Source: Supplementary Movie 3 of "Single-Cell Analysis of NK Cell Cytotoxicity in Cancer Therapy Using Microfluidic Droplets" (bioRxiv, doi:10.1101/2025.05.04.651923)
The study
The authors enclose human natural killer (NK) cells with K562 leukaemia target cells in oil-surrounded droplets about 175 µm wide on a chip, film them at 37 °C, and compare attachment, killing and migration between differently conditioned NK cells.

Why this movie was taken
It is part of the NK cell migration analysis. Four droplets are shown, labelled NK (- K562), an NK cell without a target; NK (+ K562), an NK cell with a target; Cytotoxic NK; and Non-cytotoxic NK (cytotoxic means the NK cell kills at least one target). K562 cells carry a red fluorescent label (NucLight Red/mKate2), apparently the orange overlay; NK cells are small, about 6 µm against about 20 µm for K562. Coloured dots and lines (green, red, blue) appear to be the manual tracks of the NK cells. The NK preparation is not labelled; velocity was analysed only for peripheral blood NK cells, with or without ascites exposure. Images were taken every 15 min for 10 h; the printed clock is h:min. Scale bar 50 µm.

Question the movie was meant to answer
How do NK cells move within droplets, and does this differ with a target cell present or absent, and between cytotoxic and non-cytotoxic NK cells?

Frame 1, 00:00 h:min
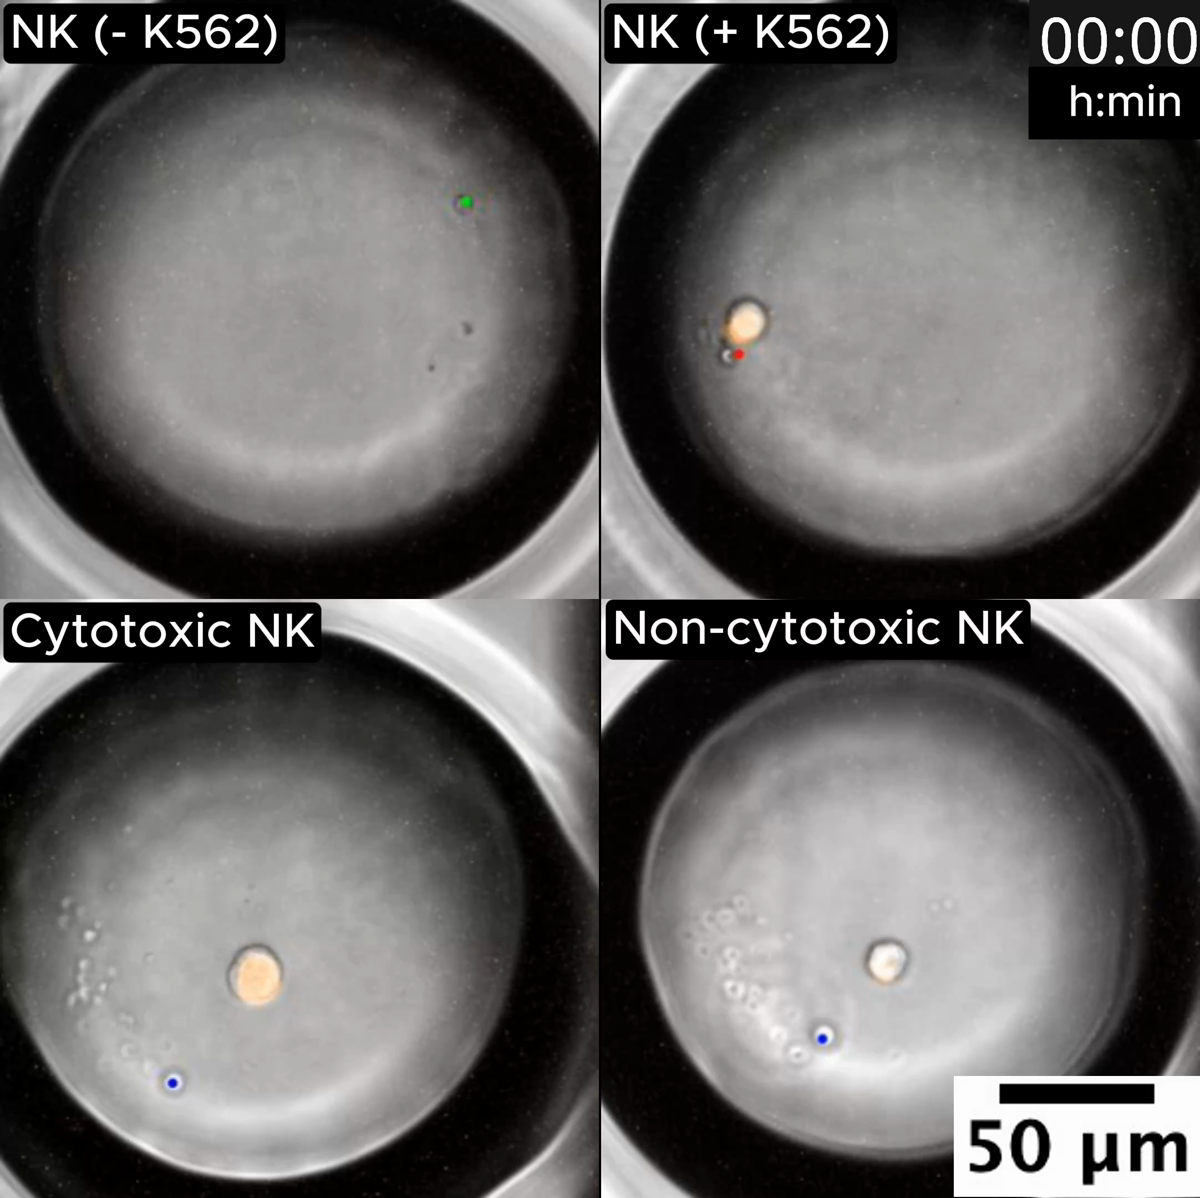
Each droplet is a closed arena in which an NK cell must find, touch and judge its target without help from other tissue. NK cells crawl by actin-driven changes of shape. K562 cells carry little MHC class I, so they barely engage the NK cell's inhibitory receptors, and their ligands for activating receptors such as NKG2D normally provoke attack. From other work, a firm contact matures into an immune synapse, where the NK cell slows and releases perforin and granzymes; it may then detach and search again. The movie asks whether a target's presence, or a kill, changes this movement.

At the start, all three K562 cells are compact and retain mKate2, consistent with intact, living targets. The cytotoxic droplet's target is the largest, about 18 µm across; the other two are both near 13 µm. In the NK (+ K562) droplet, the NK cell already lies against its target, but one frame cannot tell a synapse from chance settling. The cytotoxic and non-cytotoxic NK cells are still roughly 40 and 30 µm from their targets, centre to centre, so neither has made contact; those labels describe outcomes still to come. The NK cell without a target is alone near the droplet's edge. Small unlabelled bodies near the tracked cells in the cytotoxic and non-cytotoxic droplets are of uncertain identity, possibly debris.

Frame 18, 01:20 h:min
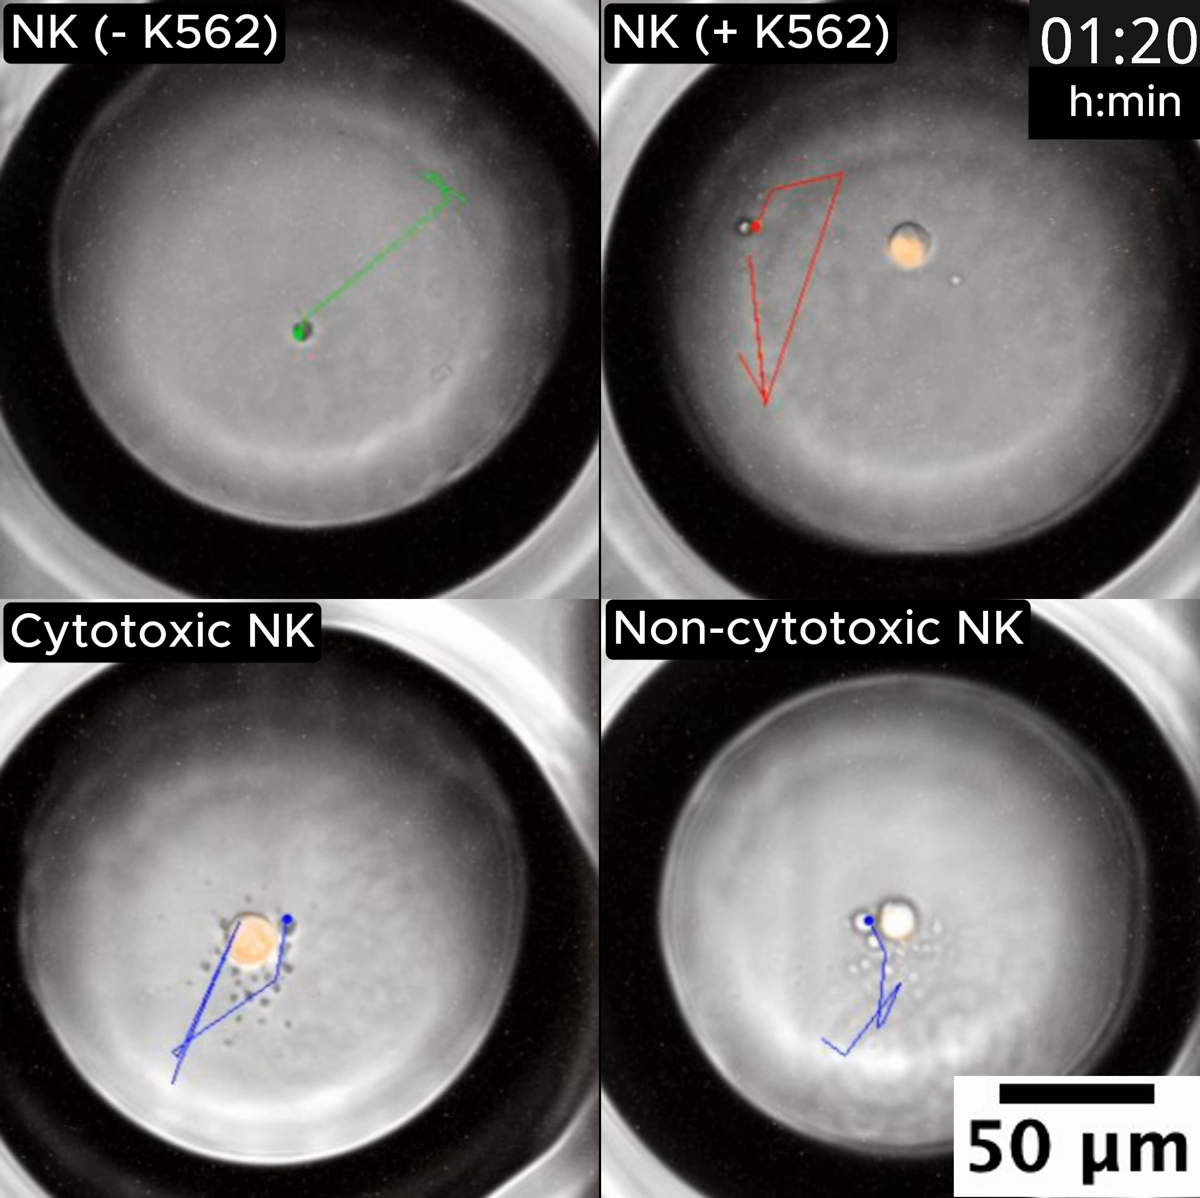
The NK cells are meeting their targets, but probably not by crawling alone. Around 01:06 the lone NK cell jumps about 60 µm, the cytotoxic NK cell about 40 µm and the non-cytotoxic NK cell about 25 µm, all within one sampling step, and the small unlabelled bodies leave the edge in the same step. These droplets share no medium, so simultaneous jumps point to a common disturbance or settling, not independent searches. In NK (+ K562) the target, a suspension cell that hardly crawls, is itself thrown about 45 µm between early images and then some 60 µm between 00:42 and 01:10. Roughly 4 µm/min for the lone cell would suit crawling, but drift explains it equally well.

Contact is still reversible. In NK (+ K562) the pair is apart by 00:14, chiefly because the target moved farther than the NK cell. They remain some 23 µm apart, centre to centre, at 00:28, touch at 00:42 and are about 36 µm apart at 00:56. The target's mKate2 already leaves part of the round cell unlabelled at 00:56, with the tracked NK cell well clear, so this is probably an off-centre nucleus and not NK damage. The cytotoxic and non-cytotoxic NK cells each come close at 00:28, retreat, and now lie against their targets. These targets remain round, so no kill is evident, and outcomes are not yet distinguishable by movement.

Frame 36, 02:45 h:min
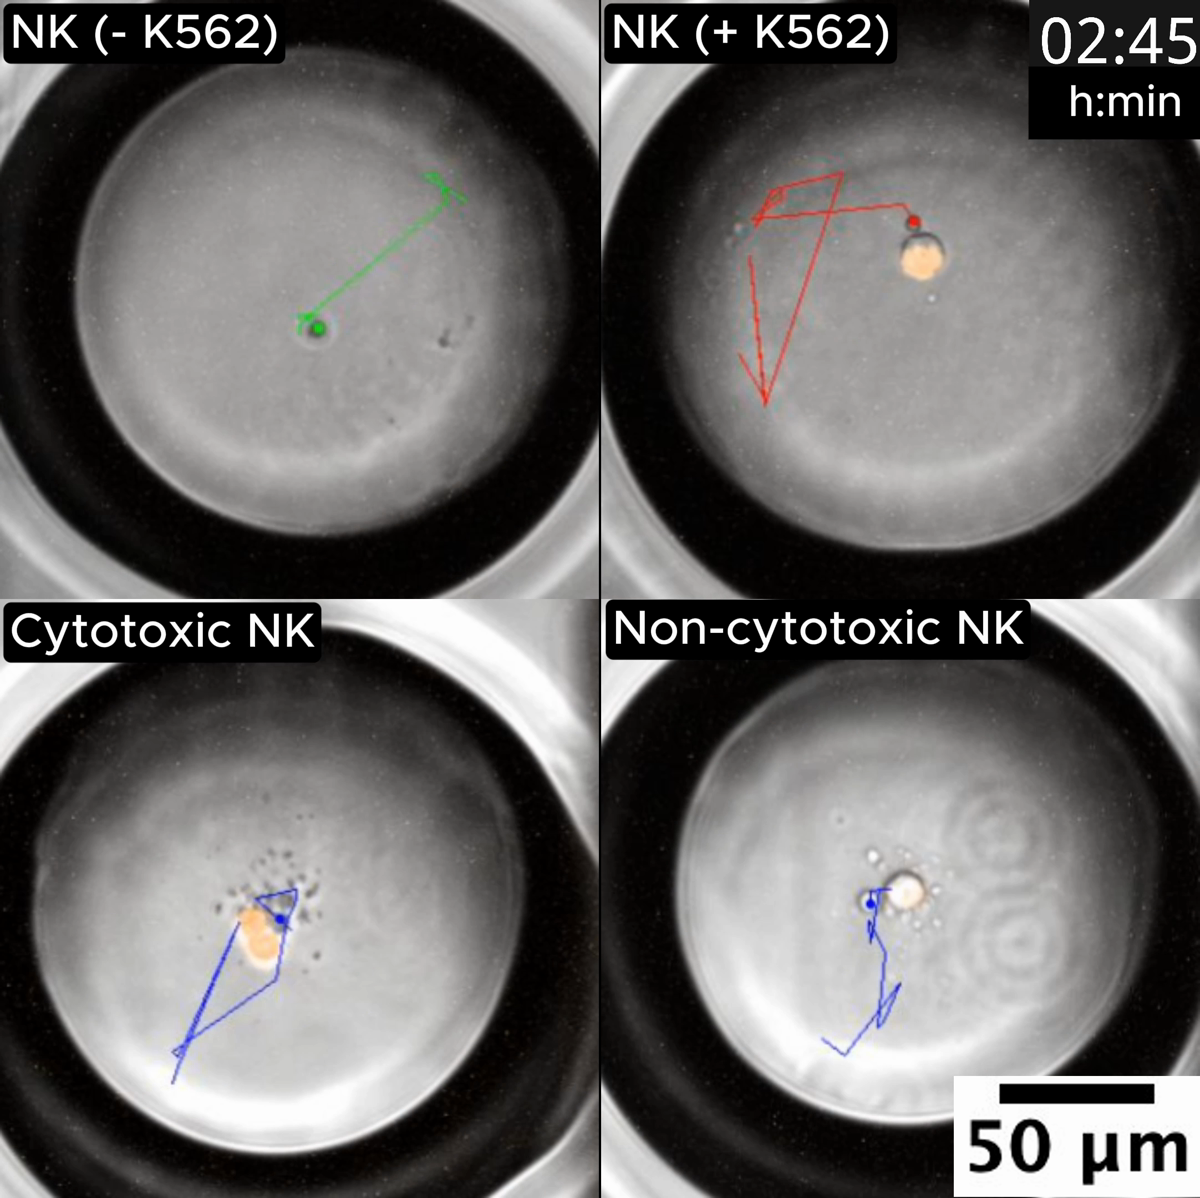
The cytotoxic NK cell appears to be committing to its target. It stays beside a round K562 cell until about 02:02, then moves onto it by 02:16; by 02:45 the target is lobed, about 1.6 times as long as wide, with the NK cell pressed into a notch. This fits a maturing synapse and possibly the first blebbing after perforin and granzyme delivery, but pulling or early division could also deform it. Retained mKate2 argues against gross rupture, without excluding early apoptosis.

The non-cytotoxic NK cell shifts around its target, which stays round. It may be probing without triggering a lethal hit, though the small bodies around the target rearrange too, so drift may contribute.

The NK (+ K562) cell lingers near the edge until 02:16, then covers about 50 µm to its target by 02:31, roughly 3 µm/min. The target barely shifts and small bodies remain at the edge, making crawling more likely here than in the earlier jumps. The lone NK cell ends only about 5 µm away.

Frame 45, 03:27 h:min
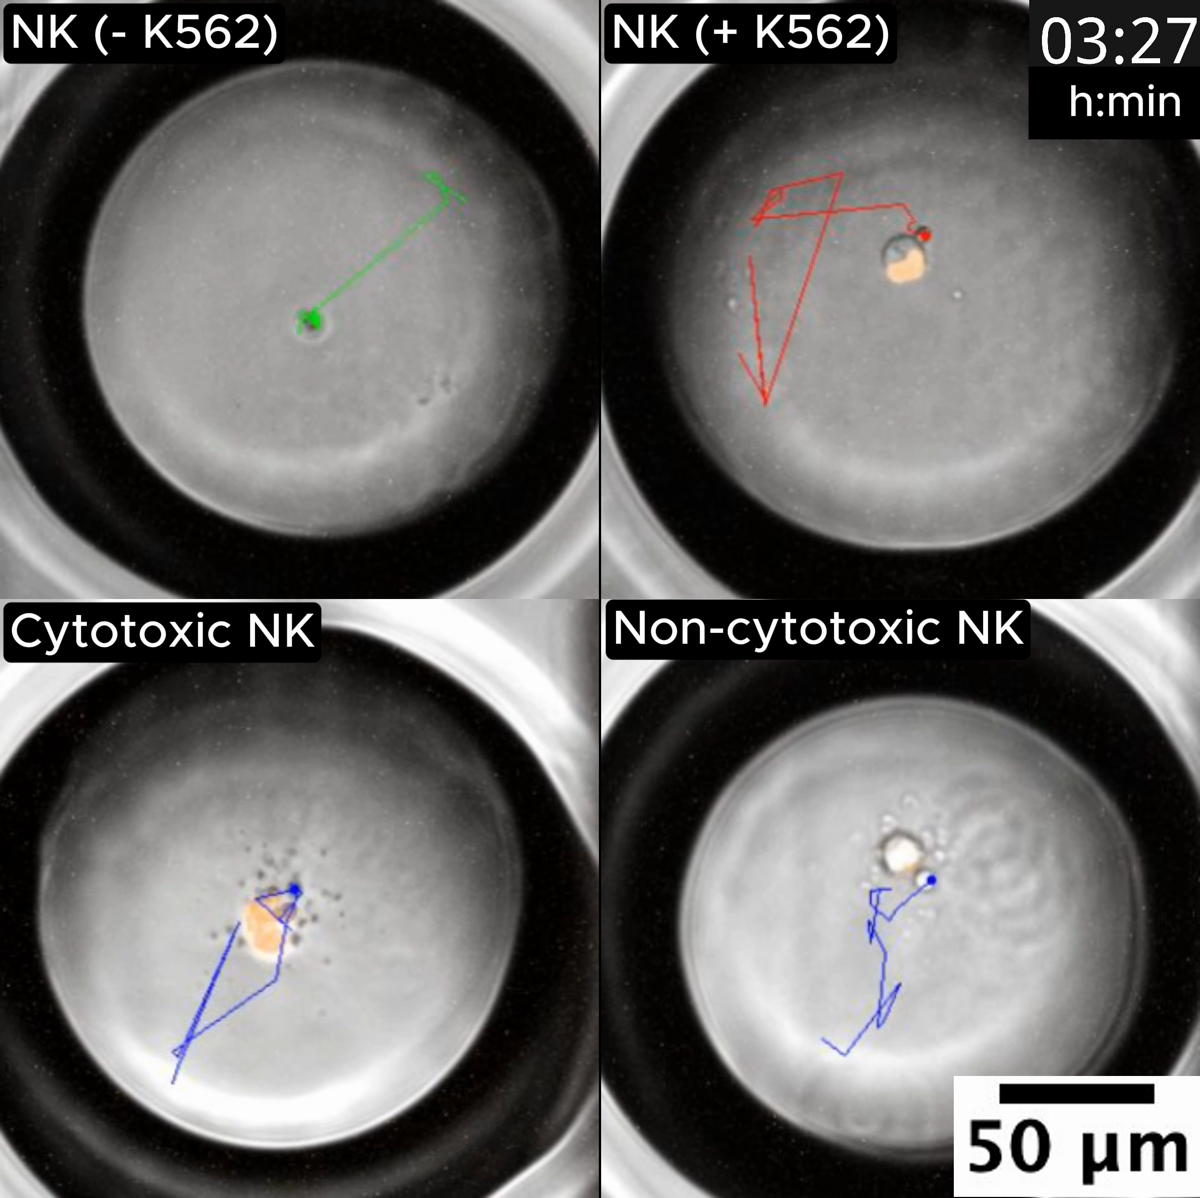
The cytotoxic NK cell keeps hold of a target that stays deformed. It backs about 10 µm out of the notch by 02:59 and then remains at the target's margin, yet the K562 cell does not round up again: its label broadens but stays lobed and roughly 1.4 times as long as wide. A deformation that outlasts the NK cell's withdrawal from the notch is harder to explain as simple pushing or pulling, and makes blebbing or another early injury more plausible. The cell keeps its mKate2, so there is no clear kill, and a hit with delayed apoptosis remains possible.

In NK (+ K562), the NK cell stays on its target, shifting along its margin by 03:27. From about 03:13 the target's label is indented and then occupies only part of a still-round cell. The same partial label appeared before lasting contact, and NucLight mKate2 is normally nuclear, so an off-centre nucleus coming into view as the cell turns is the likeliest reason; nothing here calls for injury.

The non-cytotoxic NK cell moves around its round target, consistent with continued probing, but its last step coincides with droplet displacement and rearranging small bodies, so it is partly passive. The lone NK cell moves only a few micrometres, suggesting that its earlier jump was not sustained migration.

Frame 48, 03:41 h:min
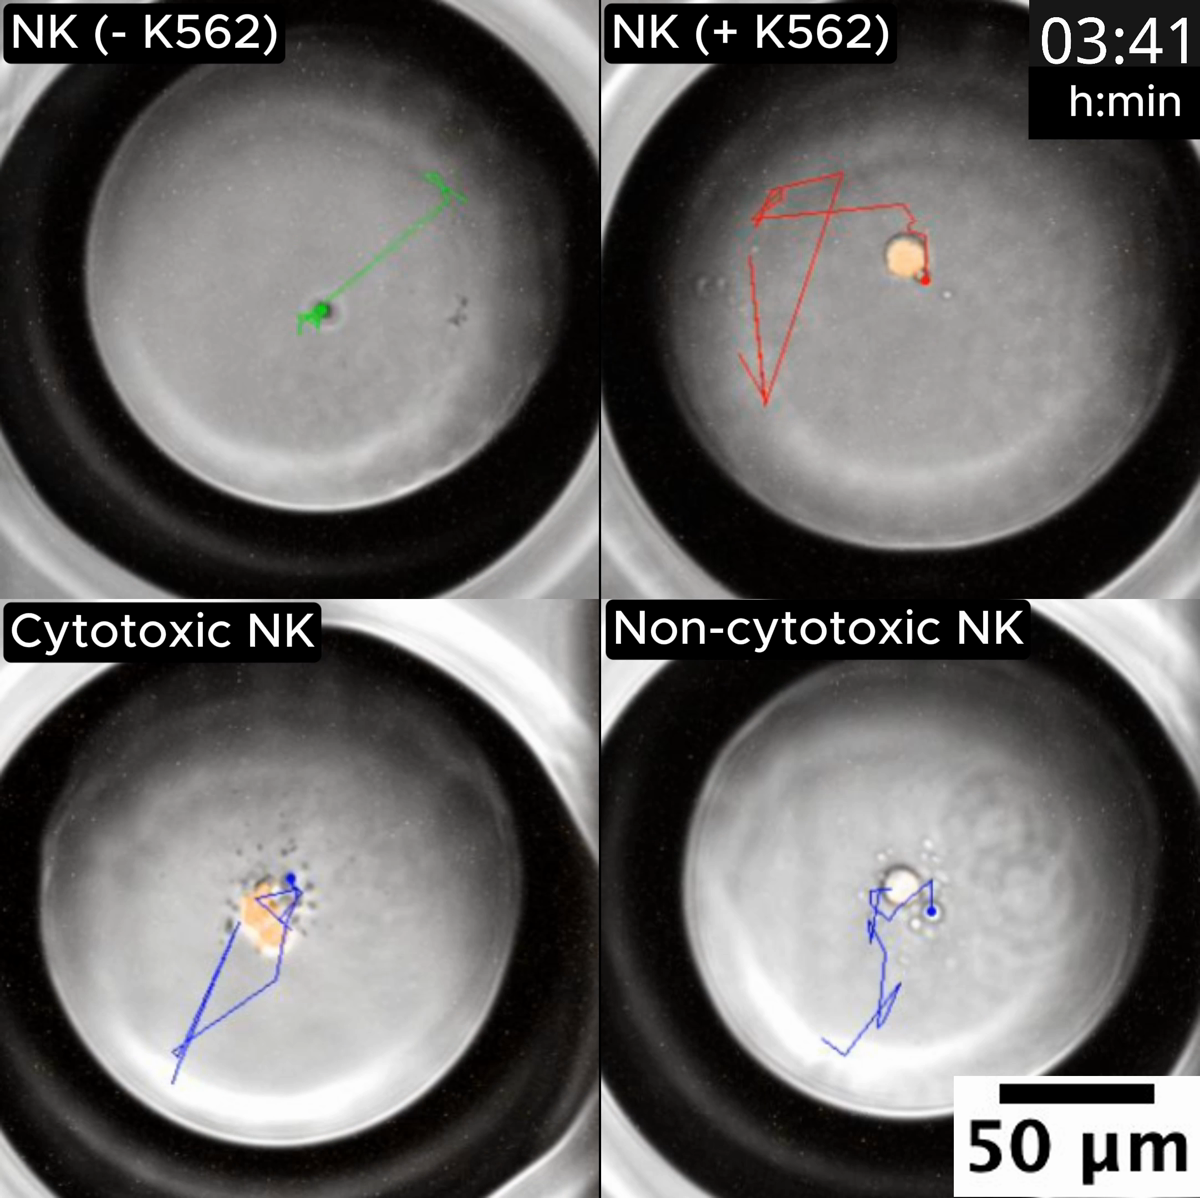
The cytotoxic droplet's K562 cell remains misshapen, with a lobed margin and uneven mKate2, while the NK cell stays at the same side, moving only about 4 µm. Continued deformation under persistent contact makes injury, perhaps membrane blebbing, more plausible. The retained label still leaves the kill unproven, and pulling could do the same.

In NK (+ K562), the NK cell passes from one side of the target's margin to another, about 15 µm away, while the target's label again fills most of its outline. An unlabelled part that comes and goes in a round cell fits turning of the cell about an off-centre nucleus, not a fixed nuclear injury.

The non-cytotoxic NK cell and its round target shift about 10 µm together, keeping their spacing, just as their droplet slides about 12 µm the opposite way, undoing its earlier displacement. They are probably being carried, perhaps still attached, so this step says little about crawling. The lone NK cell moves about 5 µm as its droplet shifts and nearby debris moves farther, so it shows no clear search.

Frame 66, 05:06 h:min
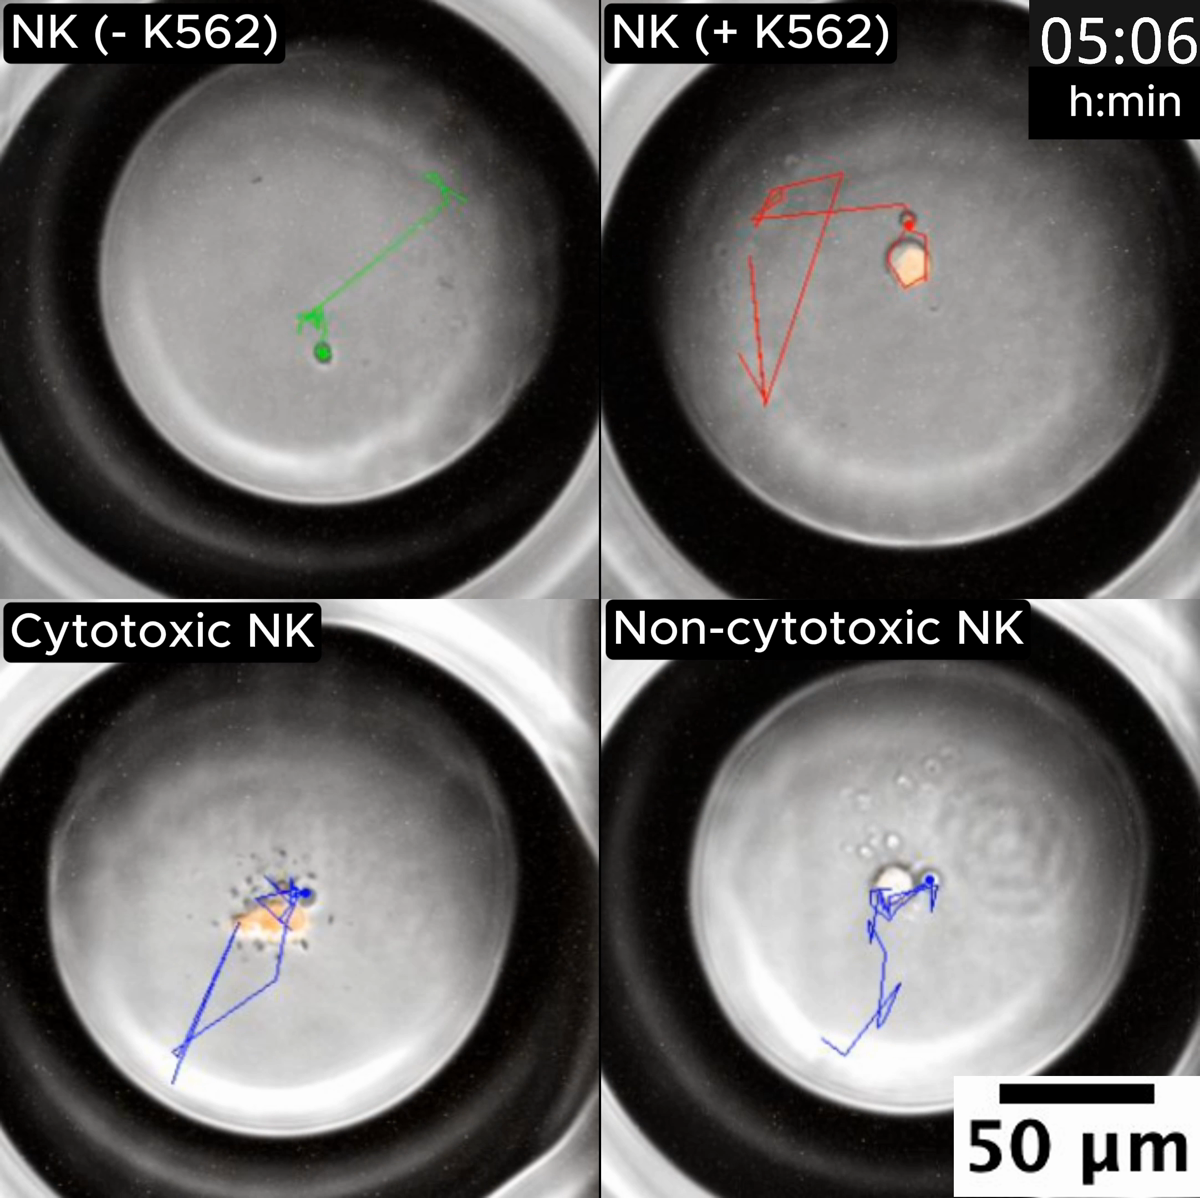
The cytotoxic droplet's K562 cell now looks increasingly like a dying target. Its deformation deepens through this interval, leaving the cell flattened to nearly twice as long as wide, ragged and unevenly labelled. The NK cell stays on the same margin, sliding up to about 13 µm along it, as expected for a lasting but mobile contact. Apoptotic blebbing is likely, but retained mKate2 leaves the moment of killing undefined.

In NK (+ K562), the NK cell travels more than halfway around its nearly stationary target, arriving by 05:06 at the pole opposite where it started. The target's label stays weighted toward one side while the NK cell circles, so crawling along the surface explains this better than the pair turning as one. In microwells, activated NK cells likewise scan a target's surface while in contact (PMC3945532). The target remains compact.

The non-cytotoxic NK cell shifts back and forth beside a still-round target; small bodies also rearrange, so drift contributes.

The lone NK cell moves about 13 µm, mostly before 04:24, then changes shape with little displacement. It moves against its droplet's slight shift, favouring slow local crawling.

